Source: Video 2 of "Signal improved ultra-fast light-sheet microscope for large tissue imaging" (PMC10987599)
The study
The authors build an axially swept light-sheet microscope that scans two light-sheet foci in step with the camera, and test it on cleared tissues and on live zebrafish larvae in water.

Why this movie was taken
It is the live-imaging test. A Tg(6xNFKB:EGFP) larva, 3 days post fertilization, was anaesthetized with tricaine, the posterior part of its tail was cut with a scalpel, and it was mounted in 1.5% agarose in a plastic (FEP) tube. EGFP is made when NF-κB, a transcription factor in inflammation and immune responses, is active. One region at the injury site (position 1) was imaged every 15 min over 16 h. After a title card, the upper panel is the xy view and the lower panel the xz view; elapsed time is printed at top left. Dim signal looks blue and bright signal green; the colour scale is not explained. Red arrowheads mark areas chosen by the authors. The scale bar is unlabelled (100 µm in the related figure). The cut edge is not labelled in the frames seen.

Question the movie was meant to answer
Where is EGFP signal found near a tail injury, and does its position, shape or brightness change with time?

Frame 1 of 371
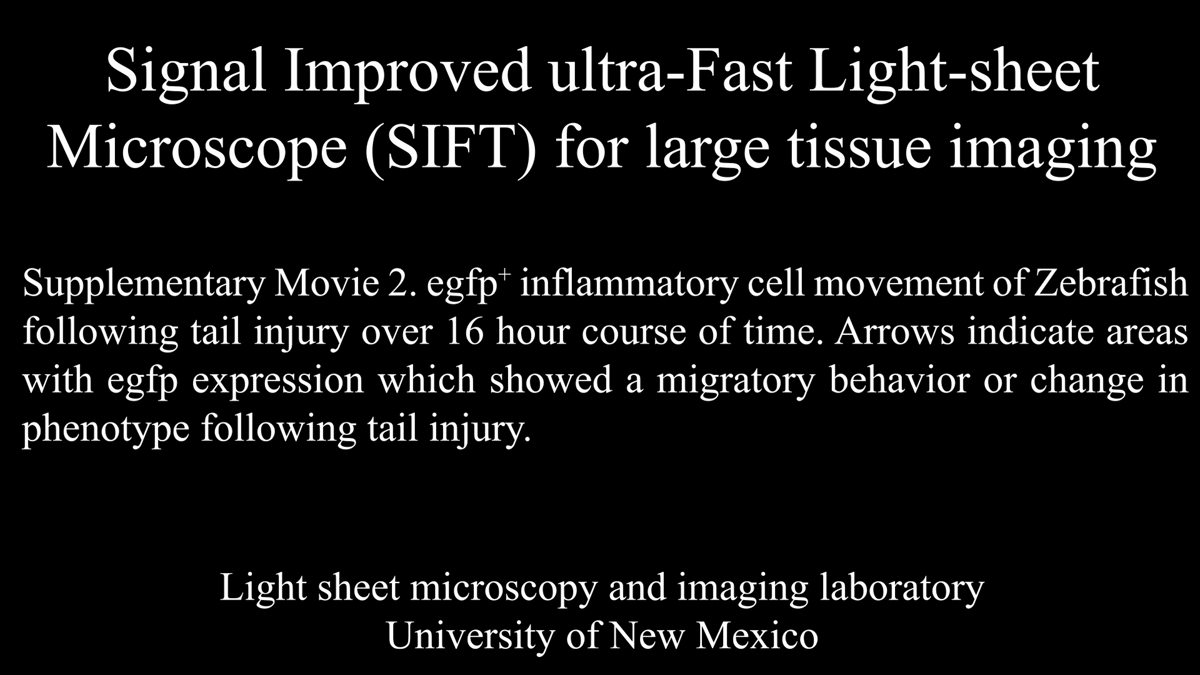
The system is the cut tail of a 3-day zebrafish larva, where skin, muscle, notochord, spinal cord, vessels and blood-forming tissue lie close together and innate immune cells can crawl between them. In resting cells, IκB proteins hold NF-κB in the cytoplasm. Damage signals, microbial products or cytokines activate the IKK kinase, IκB is degraded, and NF-κB enters the nucleus to switch on inflammatory and survival genes. In this larva it also drives EGFP from six NF-κB binding sites.

In other larval wound studies, neutrophils arrive within minutes to hours and macrophages follow, while epithelium closes the wound. EGFP must be transcribed, translated and matured, and it is long-lived, so brightness reports NF-κB activity summed over past hours. The reporter also does not identify cell type: epithelial cells and lateral-line neuromasts, among others, can carry it without injury. A moving signal could therefore be a crawling leukocyte, while a signal brightening in place could be a resident cell turning on the reporter.

No tissue is visible yet, so the starting state cannot be judged. The title card calls the signal "inflammatory cell movement" and says the arrows mark migration or changed phenotype; this is the authors' interpretation, which the coming frames must test.

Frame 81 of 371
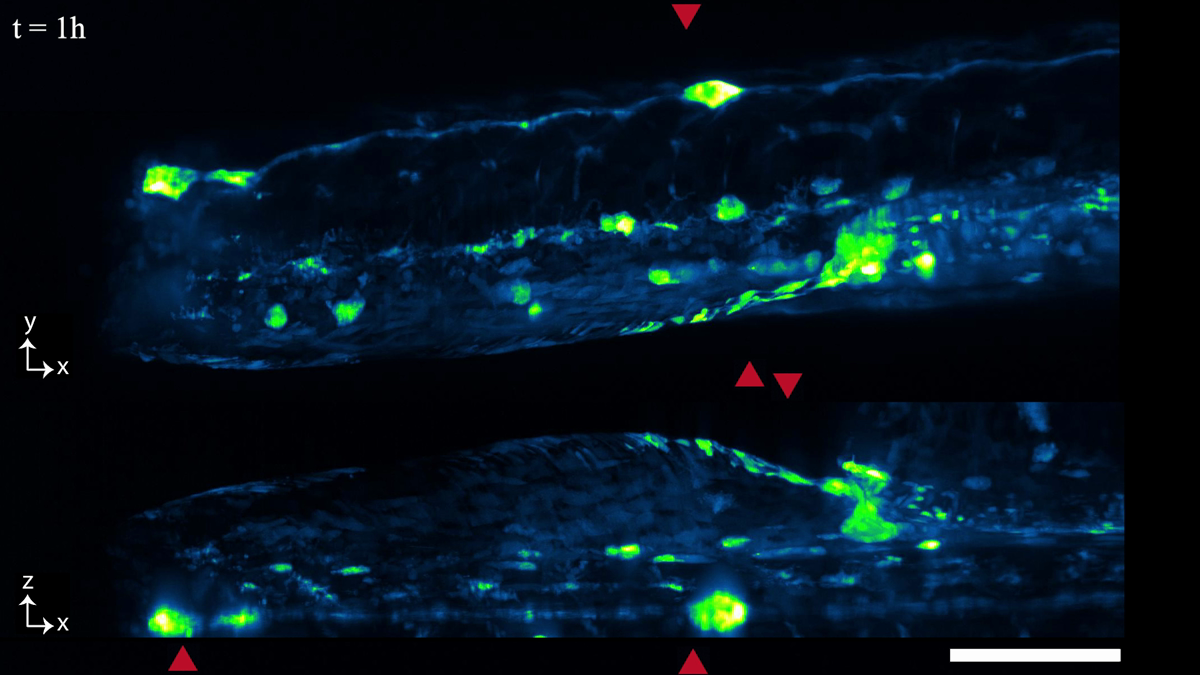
At 1 h the tail already holds several strongly EGFP-positive populations, and since EGFP needs roughly an hour or more to be made and mature, much of the brightest signal probably predates the cut. The time between cutting and t = 0 is not given.

An apparently uncut EGFP larva filmed for the same study has a matching pattern: neuromasts on a thin strand, a bright column where the gut ends at the vent, slender cells along the ventral edge behind it, and a spaced row of compact cells in the ventral tail. By comparison, the compact clusters on a continuous strand here, near one face of the tail in xz, are most likely neuromasts joined by interneuromast cells. The dense mass on the opposite margin, hourglass-shaped in xz, is probably the vent and end of the gut, and the elongated cells converging on it are ventral surface cells. This places the blunt, probably cut end toward the tail tip.

Separate rounded or elongated cells lie between these structures, where the uncut larva has its row of compact cells, which keeps its spacing for many hours. They are leukocyte candidates only provisionally; many may be residents. This view sets the baseline and shows no migration yet.

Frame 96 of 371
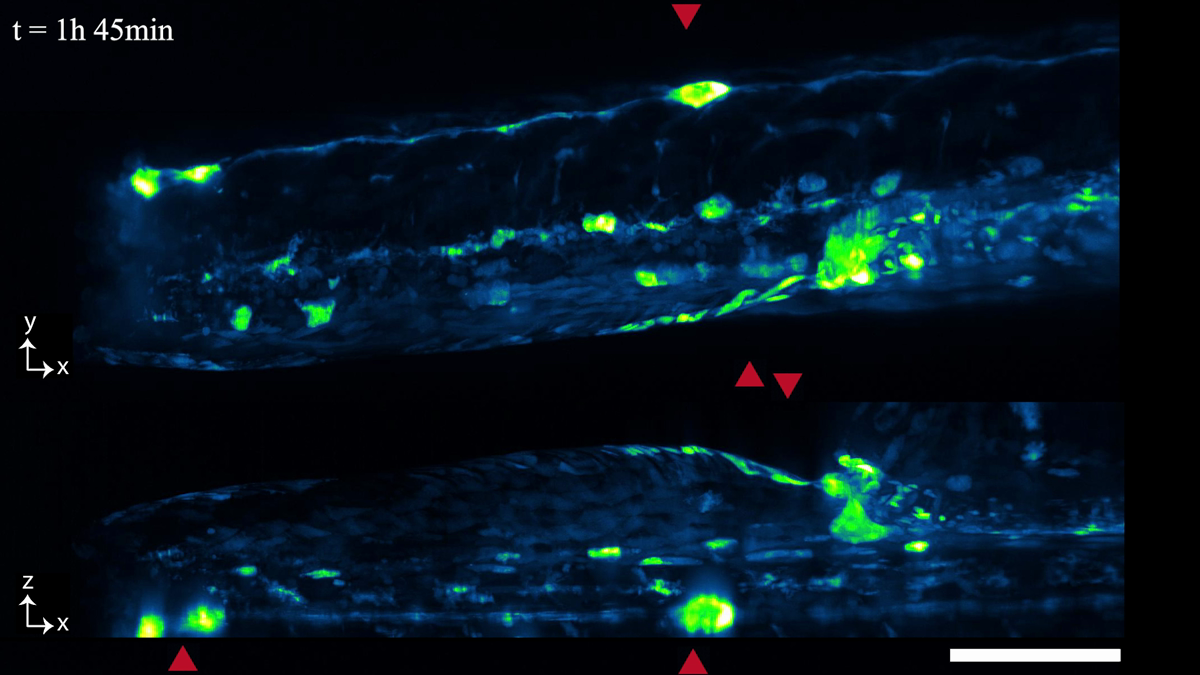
The main change is in the tissue carrying the cells: the tail shifts toward its blunt, probably cut end and lengthens by a few percent. The neuromast-like cluster farther along the tail and the dense marginal mass move only about 10 µm or less, while cells near the blunt end move about twice as far. Straightening, swelling or early tissue extension in soft agarose could do this, so shared displacement should not be read as leukocyte migration.

Against that background, the terminal cluster shrinks and comes closer to its neighbour on the strand, which brightens. Lateral-line cells may be rearranging near the injury, but the terminal cluster also sits at the edge of the imaged depth, so part may have left the volume. Two leukocyte-like cells keep their spacing while one becomes narrower and the other more angular, suggesting shape change without net crawling. A small bright cell nearer mid-tail disappears and its neighbour dims; EGFP is too stable for simple shut-off in 45 min, so movement out of view, bleaching or cell loss is likelier.

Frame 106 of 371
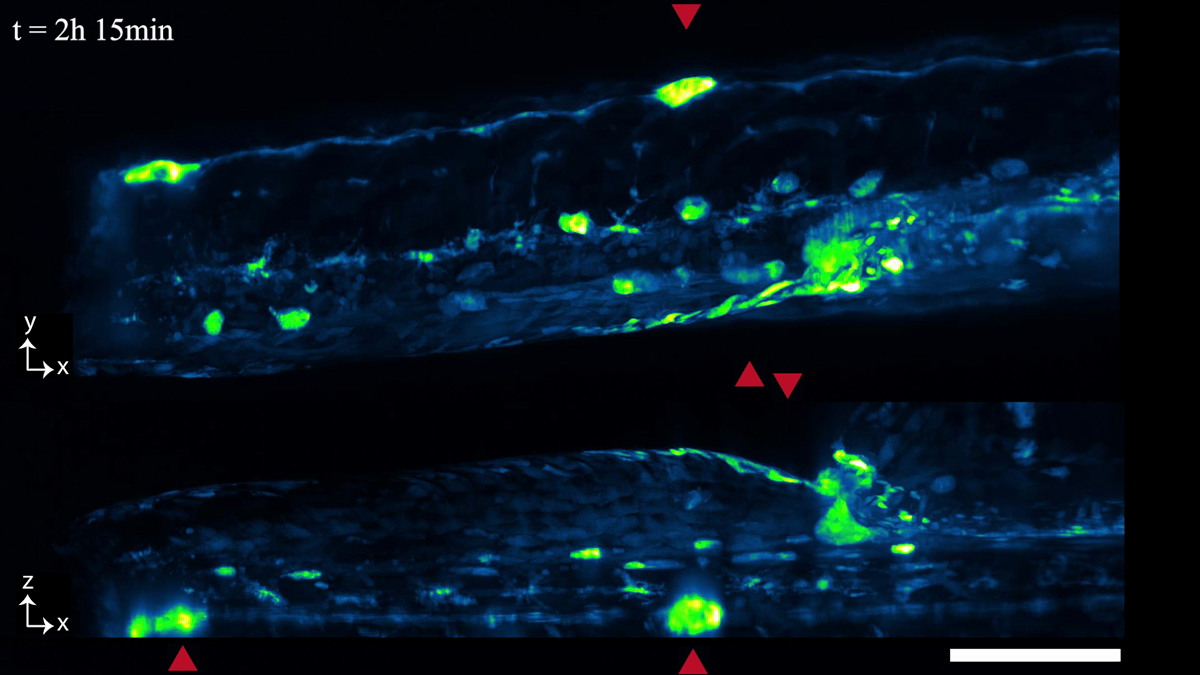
The two lateral-line-like clusters at the blunt end join into one elongated EGFP-positive body over these 30 min, in both xy and xz. The inner cluster is carried endward at about the speed of neighbouring tissue, while the terminal one lags. Passive crowding at the probable cut edge could therefore close the gap, although active regrouping of lateral-line cells is possible. The terminal cluster's persistence argues against most of it having left the volume.

The tail continues its steady slide toward that end. Many internal cells move about 12–17 µm, but the mid-tail neuromast-like cluster and the elongated surface cells move only about 7–8 µm, so deep tissue may be slipping beneath the skin, or the tail may be rotating slightly.

The leukocyte candidates largely keep their spacing. The angular one becomes more compact, suggesting shape change without clear crawling. Near the dense marginal mass, one end of a dim cell brightens, from new reporter or a neighbour moving into view.

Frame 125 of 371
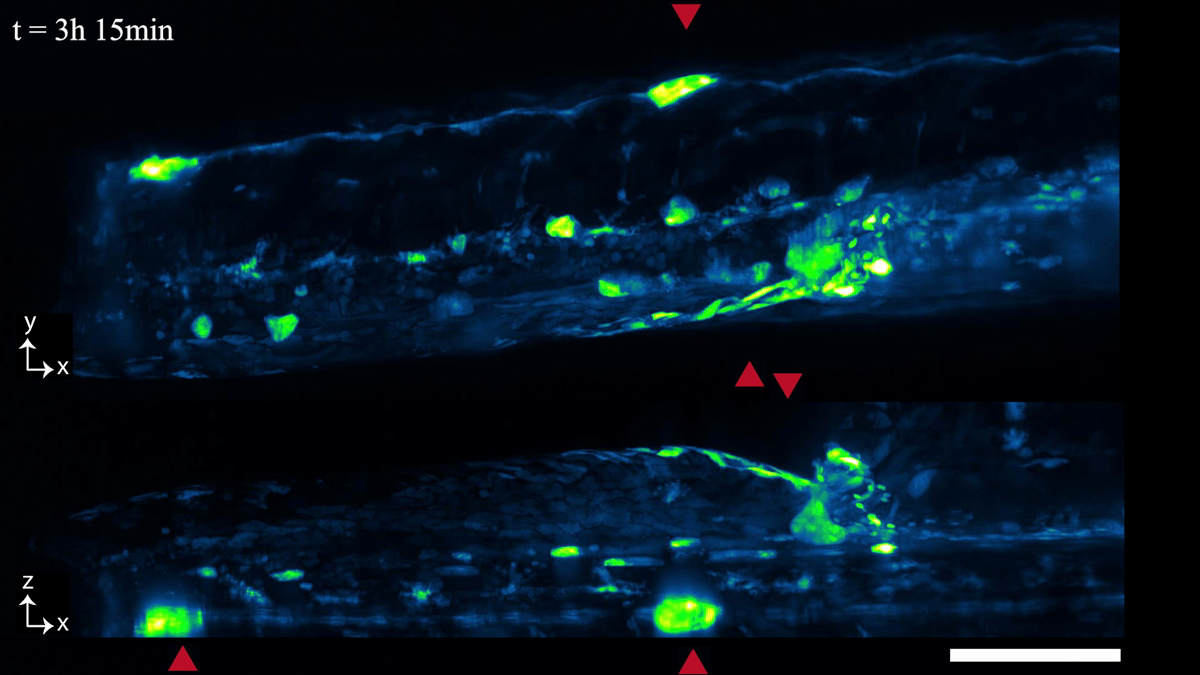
The lateral-line-like cells at the blunt end consolidate: the freshly joined, two-lobed body becomes one compact block in xz by about 2 h 45 min and stays that way. Its outer edge draws inward while nearby tissue drifts outward, so passive carriage alone explains this less well, and active cell cohesion or rearrangement is plausible. The mid-tail cluster lengthens several micrometres toward the cut while its other end barely moves, probably from stretch or cell rearrangement.

Within the dense marginal mass, the rounded lobe where the surface cells join gradually shrinks, leaving a narrow, fibrous neck. Its deep base moves about 10 µm or more endward but its outer part only about 4 µm, so shear or rotation may be drawing the neck out or turning the lobe until it overlaps its neighbours.

The two leukocyte candidates near the cut keep their spacing as the tissue carries them. One dims and rounds while the other tapers again, supporting shape change without net crawling. No new population of EGFP-positive cells gathers at the end.

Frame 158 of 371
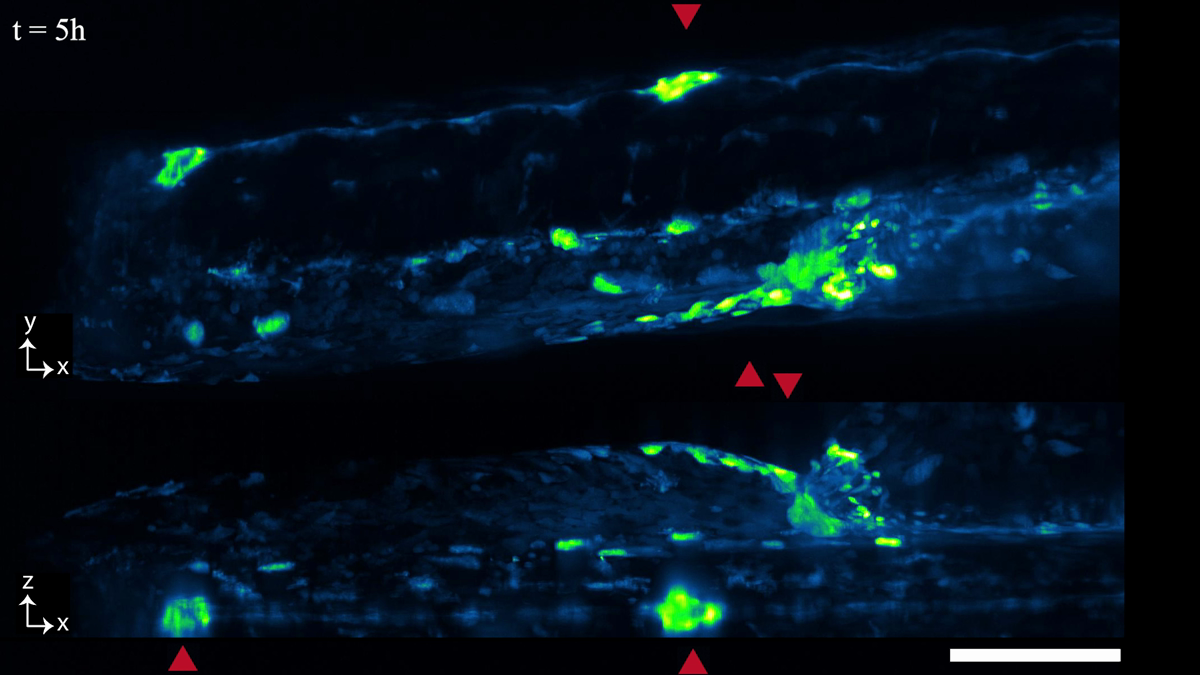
The lateral-line-like cells near the probable cut draw away from it: over 1 h 45 min their outer edge retracts about 15 µm and their inner edge moves inward about 5 µm, while the two leukocyte candidates nearby drift roughly 5 µm endward. This gradual opposing movement strengthens the case for active contraction or cohesion, possibly with pull along the interneuromast strand. The block opens into bright cells around dim gaps, so it is reorganizing or losing some EGFP-positive cells.

The mid-tail cluster stays anchored but gains a side lobe in xz, perhaps as cells rearrange. Along the opposite margin, the slender surface cells become shorter and plumper where they meet the dense mass, mostly by 5 h. Contraction or epithelial remodelling could do this.

The internal cell row shifts about 6 µm toward that margin and about 4 µm in depth, suggesting the tail rolls, which could also explain some shape changes and dimming. The leukocyte candidates keep changing shape without convincing migration.

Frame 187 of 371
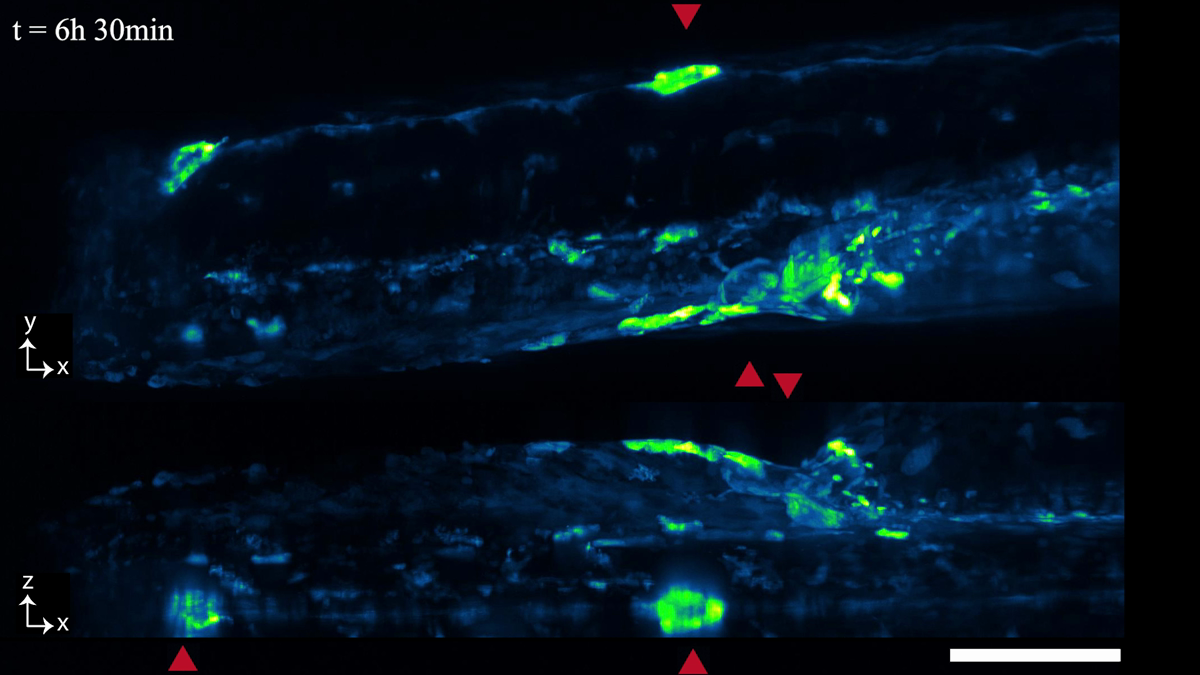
The surface cells on the opposite margin draw away from the dense mass. Their band's leading tip advances about 10 µm toward the probable cut and its rear about 20 µm, while the mass nearly keeps its position along the tail. The band therefore shortens, and its separate cells close up into nearly continuous signal by 6 h 15 min. This relative movement fits collective epithelial migration or contraction, though traction from the rolling tail could contribute.

A dim, thin-walled pocket opens in the gap: a compact lobe becomes hollow by 5 h 15 min, has a rounded outline by 5 h 30 min and is about 30–40 µm wide by 6 h 30 min. In xz its wall still joins band to mass. It could be a distending lumen at the vent. Gut and pronephric ducts both end at the larval cloaca (PMC10387350), so either could supply fluid, but tissue uncovered as the brighter cells leave is also possible.

At the ventral edge near the cut, a flat surface cell rounds up into a hollow, ring-like body by 6 h, perhaps swelling before being shed. The terminal lateral-line-like cluster opens into a rim around a dim centre and extends a point inward along its strand. Mid-tail leukocyte candidates dim or become lobed, and one near the cut becomes branched; none clearly crawls.

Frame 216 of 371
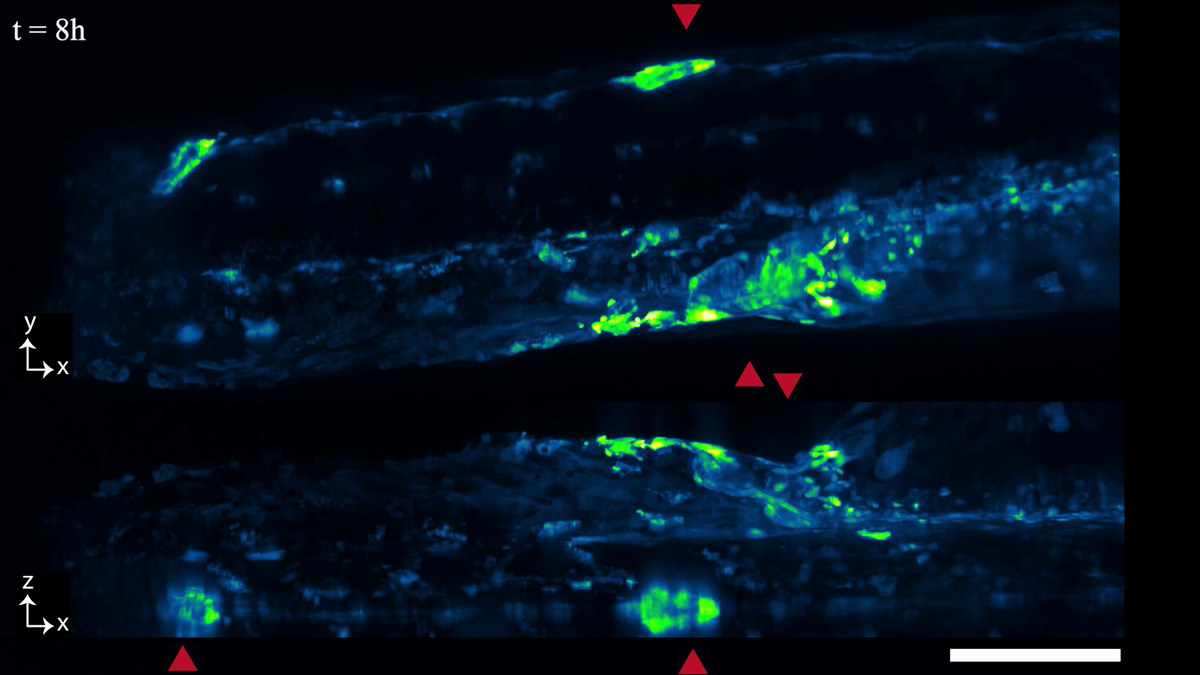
The surface band moves on toward the probable cut while losing its cohesion. Its leading tip moves about 15–20 µm, but internal cells nearby and the dense mass move about 10–14 µm the same way, so tissue drift explains most of the advance. By 7 h the nearly continuous signal has separated into clumps, and by 8 h the leading clump is ragged and knobbly, with small round pieces at its edge. Cells may be loosening and extending protrusions as they migrate, or rounding up and fragmenting under stress; the reporter alone cannot decide.

The thin-walled pocket elongates slightly: its cutward wall travels about 18 µm, the band's rear and the dense mass about 14 µm each. EGFP brightens on that wall from about 7 h. In xz its walls run back to the mass, which makes a stretched tubular lumen, such as the vent, more plausible than tissue merely uncovered by departing cells.

The mid-tail neuromast-like cluster extends cutward from a nearly fixed rear. The near-cut leukocyte candidates become more compact without clear crawling.

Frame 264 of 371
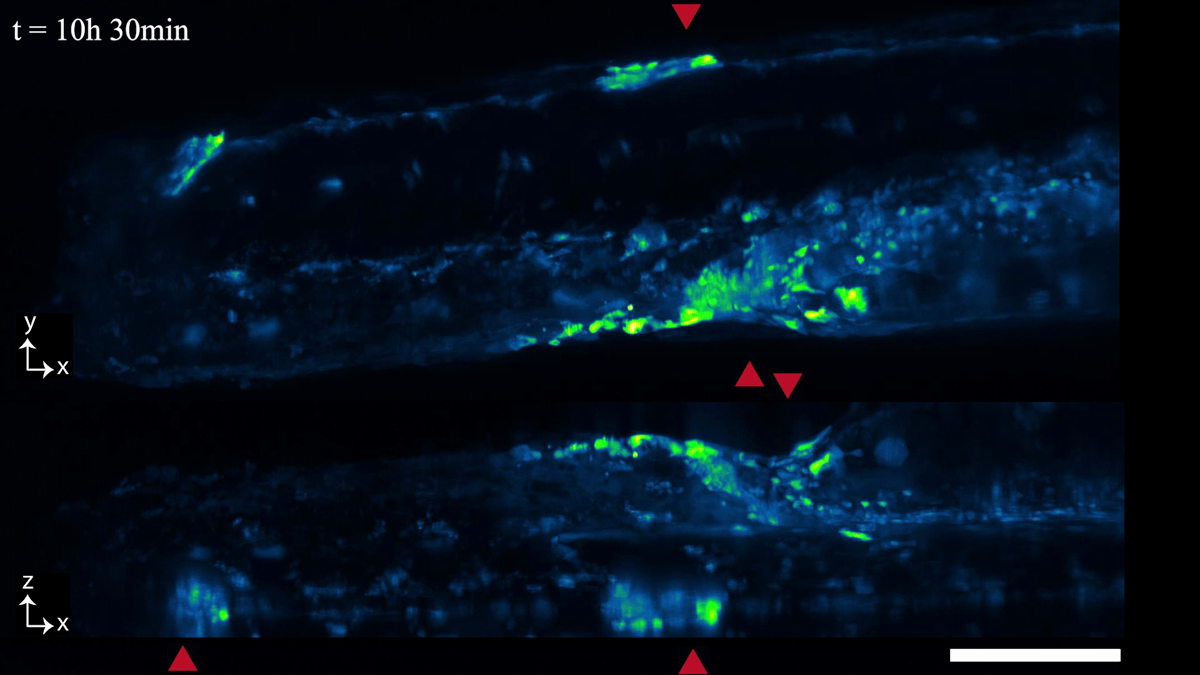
The pocket beside the dense mass abruptly collapses. Its thin wall persists until 10 h, but by 10 h 30 min the outline is gone and a compact, bright, fan-shaped body takes its place, while the two separate walls in xz become one thick band. A lumen emptying and folding shut fits this speed, favouring a gut or vent identity, though roll or muscle contraction could also close it. The sudden brightening is probably reporter-rich wall packed together, since new EGFP takes longer to appear.

The surface band disperses gradually before this: its leading clump turns ragged by 8 h 45 min, then splits into small, rounded pieces reaching about 25 µm closer to the probable cut, while its rear moves only about 8 µm. Loosening with migration remains possible, but the small pieces make fragmentation or cell shedding likelier than before.

The mid-tail neuromast-like cluster stretches cutward from its fixed, bright rear and opens a dim gap, while the terminal cluster narrows and dims. The near-cut leukocyte candidates still do not clearly crawl.

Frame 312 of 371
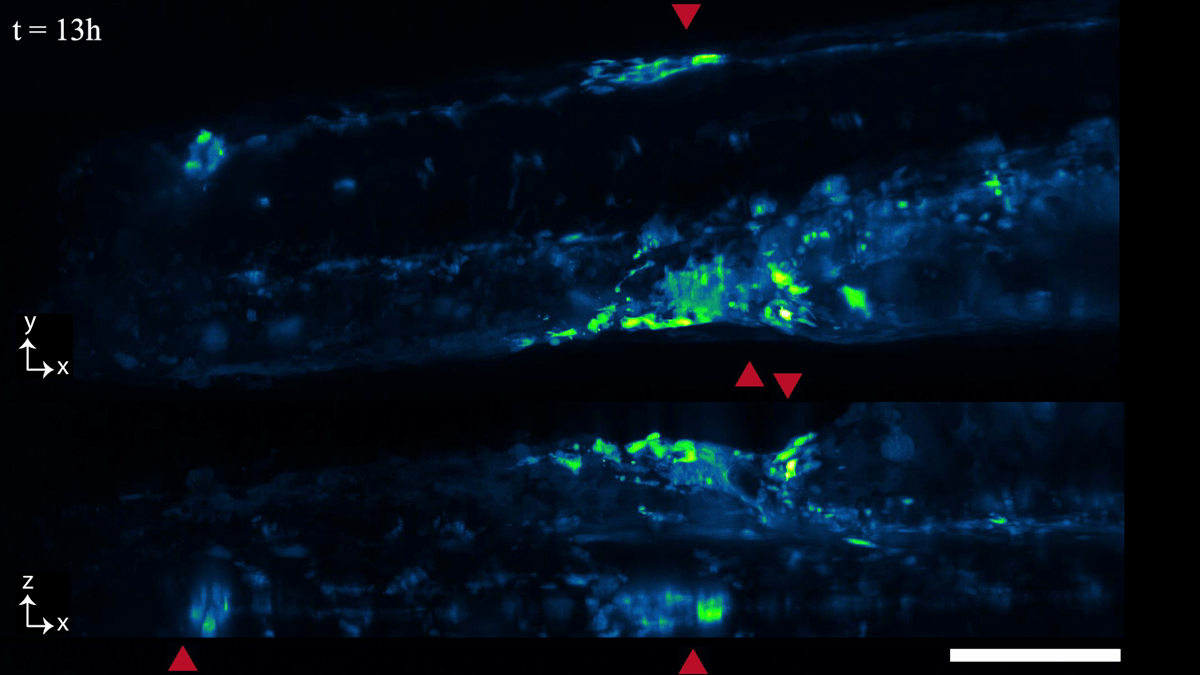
The strongly EGFP-positive cells around the vent-like structure now gather toward the probable cut while surrounding tissue does not. In xz, cells on its far side travel about 20 µm cutward, turning from slender to rounded and stacking into a bright knot by 13 h; the angular, isolated cell just beyond stays in place and draws in its corners. Active cell movement or local wall contraction therefore fits better than tissue drift. The fan-shaped body shifts about 5–10 µm the same way and dims into parallel streaks, perhaps wall folds, and a dark space opens behind it in xz by 12 h 30 min to 13 h, so its collapse may be partly reversing.

Near the cut the long endward drift has reversed, mostly from 11 h 30 min: the leukocyte candidates move inward together by about 12–13 µm and mid-tail muscle by about 8 µm, probably by recoil or shortening rather than crawling. The terminal lateral-line-like cluster contracts from a slanted strip into a compact ring, while the mid-tail cluster frays into strands cutward.

A pair of small cells farther from the cut brightens nearly in place between 12 h and 12 h 30 min, so coming into focus explains it at least as well as arrival; new EGFP would normally build up more slowly.

